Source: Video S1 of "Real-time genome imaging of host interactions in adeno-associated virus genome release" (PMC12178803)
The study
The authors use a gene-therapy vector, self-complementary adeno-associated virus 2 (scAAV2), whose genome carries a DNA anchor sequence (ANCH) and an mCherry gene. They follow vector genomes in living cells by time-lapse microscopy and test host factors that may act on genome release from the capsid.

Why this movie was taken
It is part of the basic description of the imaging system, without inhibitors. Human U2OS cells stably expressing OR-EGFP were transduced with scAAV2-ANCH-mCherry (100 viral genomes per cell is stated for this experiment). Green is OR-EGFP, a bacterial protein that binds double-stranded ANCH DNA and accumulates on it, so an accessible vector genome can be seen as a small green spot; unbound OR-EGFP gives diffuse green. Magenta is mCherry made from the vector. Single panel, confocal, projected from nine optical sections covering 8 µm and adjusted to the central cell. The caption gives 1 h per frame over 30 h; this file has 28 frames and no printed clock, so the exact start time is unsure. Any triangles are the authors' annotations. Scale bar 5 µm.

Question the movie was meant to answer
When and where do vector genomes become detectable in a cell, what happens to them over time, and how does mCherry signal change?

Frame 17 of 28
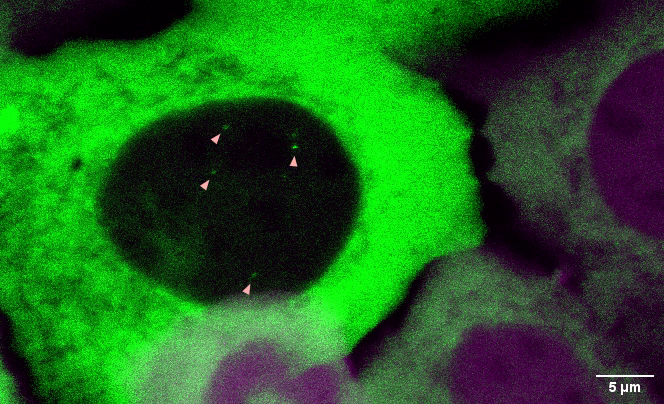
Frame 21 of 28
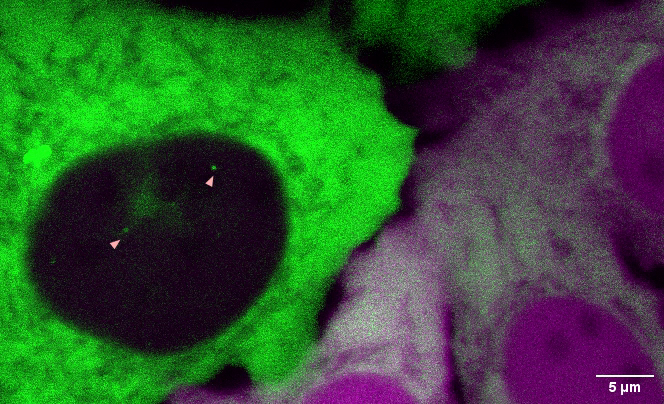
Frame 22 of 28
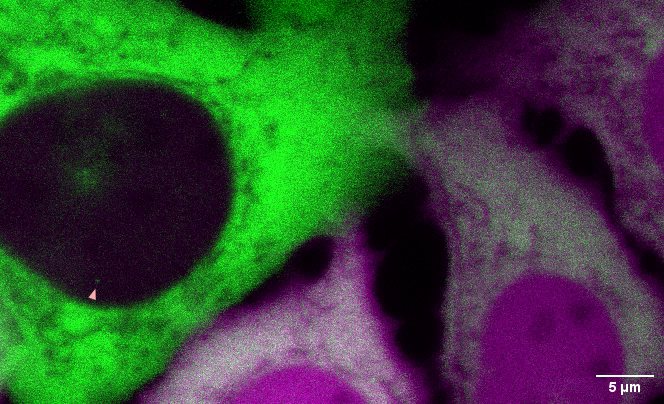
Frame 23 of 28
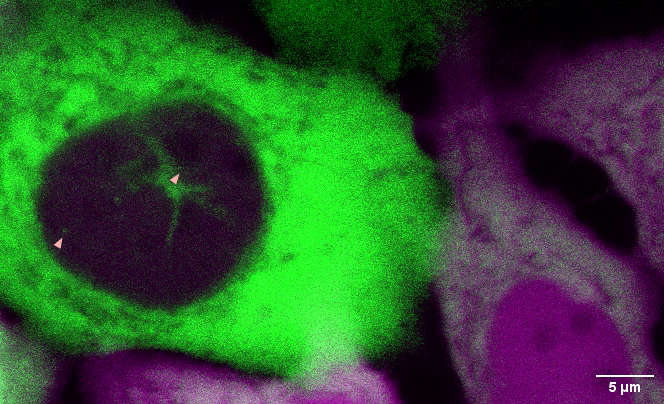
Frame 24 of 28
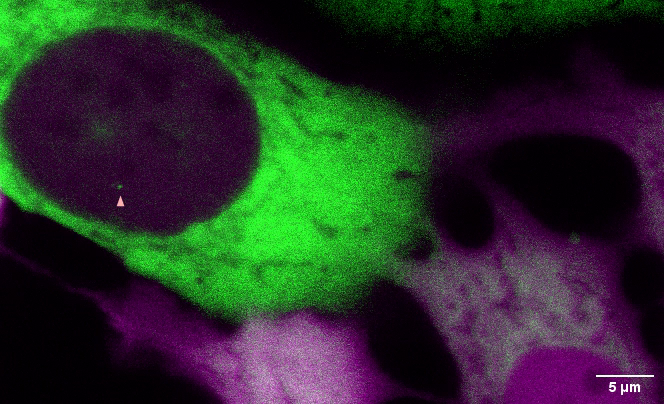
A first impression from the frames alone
A nuclear haze sharpens over about three hours into a star-shaped branched OR-EGFP network, then is gone within an hour. Seen: a faint patch at frame 20 becomes more structured at frame 21, persists at frame 22 and resolves at frame 23 into thin branches several micrometres long radiating from a bright hub. By frame 24 only a soft patch remains. Established: nuclear-envelope folds and invaginations filled with cytoplasm would carry OR-EGFP into the nuclear outline. Inference: folds remain the best reading, but the radial shape and a hub that may develop over hours suggest an organised structure, such as an invagination around a cytoskeletal focus or centrosome pressing on the nucleus, about 5 h before mitosis. A less likely alternative is OR-EGFP assembled on an intranuclear scaffold. One marked genome lies beside the hub, so the structure could also produce a false genome call or hold a genome close to cytoplasm.

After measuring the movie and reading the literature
A star-shaped fold fleetingly indents the nucleus
In one frame of one cell, about five hours before it rounds up to divide, a star-shaped green streak crosses the nucleus; it is most likely an ordinary wrinkle of the nuclear surface caught in sharp focus, though no membrane marker was available to prove it.

Three limits come first. The sharp star is in 1 of 27 interphase frames of one cell. No z-section, membrane label or cytoskeletal label was available. And the one independent test, mCherry, failed to show the cytoplasm-like fall that a fold predicts (hub 40.0, nucleus 38, cytoplasm 33), although red is poorly measured beside bright green in compressed video.

The star itself is real. At frame 23 (22 h on the printed clock) its hub reaches 62% of the nucleus-to-cytoplasm step, about 16 times the local spread, and one arm is only 0.3-0.6 um wide. The same star is printed in Figure S1A, so it is not an error of this file.

The time course needs correcting. Clear haze also appears at frames 8-9 and 15-18, with near-background frames 10-14 between; the weaker haze at frames 4-5 is barely above the quiet frames. Haze sits at or alternates with notches in the nuclear rim at frames 9, 18 and 26. At frame 21 it is already an arm reaching the rim, and at frame 23 the star joins the rim. Soft signal persists through frames 24-26. This resembles a nuclear surface that repeatedly dimples and folds, and I put folds at about 80%.

Why it is sharp in one frame is unsettled. The nuclear outline shrinks from about 325-340 to 270-275 um2 and nuclear background doubles. A plane nearer the nuclear surface would do this; so would nuclear rounding, which is associated with wrinkling (PMC13650492). Yet frames 1-5 and 26-27 have small outlines and no star, and frames 21-22 have strong haze with large outlines, so area alone explains little. Formation and loss of a star within hours is not established.

A centrosome-organised indentation is untested, and earlier hazes at other sites count against it. An internal OR-EGFP scaffold is less likely than a fold, but the red result keeps it open.

In the only other testable live movie (Video S2), one transduced nucleus shows faint haze and no star. With no untransduced interphase movie, a virus effect cannot be judged.

The paper prints the star without comment and marks a genome at its hub. I detected no separate spot there, though the arrow hides part of it. Branched invaginations, transient wrinkles and premitotic inward deformations are known. What remains is one attractive example of a known kind, and a caution that folds may mimic or hide reporter foci.

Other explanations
1. Focus or projection change on a persistent fold, about 40% as the main cause of the apparent time course (a sub-case of the fold). For: area and background change together at f23. Against: haze was near background in 5 of 5 frames f10-14 while area stayed 301-314 um2, and was strong at f21-22 without an area fall. Not testable without z-sections.

2. Fold organised by a centrosome or microtubule aster, about 12% (also a sub-case). For: radial arms; the cell is rounded five frames later. Against: earlier hazes at other sites long before division. No label. In HeLa, transient inward deformations arose away from centrosomes (PMC10338514).

3. OR-EGFP on an intranuclear scaffold or DNA, about 12%. For: the reporter forms foci, and red at the star stays nuclear-like. Against: joined to the rim, and haze associated with rim notches.

4. Video artefact or spliced frame, <2%: the same star is printed in Fig. S1A at 22 h, which excludes an error of this file alone.

5. Visible prophase at f23: unlikely; an interphase-like nucleus persists through f27.

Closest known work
Nearest: PMC13650492 (opened, passages read). Same: transient, reversible nuclear wrinkles in untreated live MCF10A cells, associated with nuclear rounding and reduced cross-section; U2OS wrinkles after latrunculin B. Differs: lamin B1 label, no AAV, and the passages read describe no star.

PMC9243388 (opened): review of folds and branched invaginations with cytoplasmic core, including tumour and virus-infected cells and possible centrosome push. Differs: reports tubular invaginations highly stable in interphase.

PMC5547041 (opened): branched network forms in interphase and is reversible. Differs: drug-induced, slower.

PMC10338514 (opened): inward deformations in late G2/early prophase HeLa. Differs: contour dents, not a star hours before division.

PMC8014196 (opened): background on mitotic entry. PMC2850381 (opened): no match for folds. PMC7262599 (abstract only): perinuclear actin in late G2/prophase.

Left as new: one radial, hub-centred example in one frame of one AAV-vector-treated U2OS cell, and a caution for spot counting. The search on parvoviruses and nuclear invagination showed no such report.

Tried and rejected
MCherry as a cytoplasm-versus-nucleoplasm test: result nominally against the fold, with small contrast and codec coupling, so given little weight. Neighbour-nucleus width as a global focus check: segmentation merged with cytoplasm, unusable. Nuclear area as a predictor of the star: fails at f1-5 and f26-27. First automatic segmentation missed five frames (16, 20-22, 24); the seeded version replaced it, with f6 and f25 discarded. Automatic rim connection counted the blurred rim at f24-26 and was not used there. The spot search at the hub was inconclusive because the arrow hides part of it.

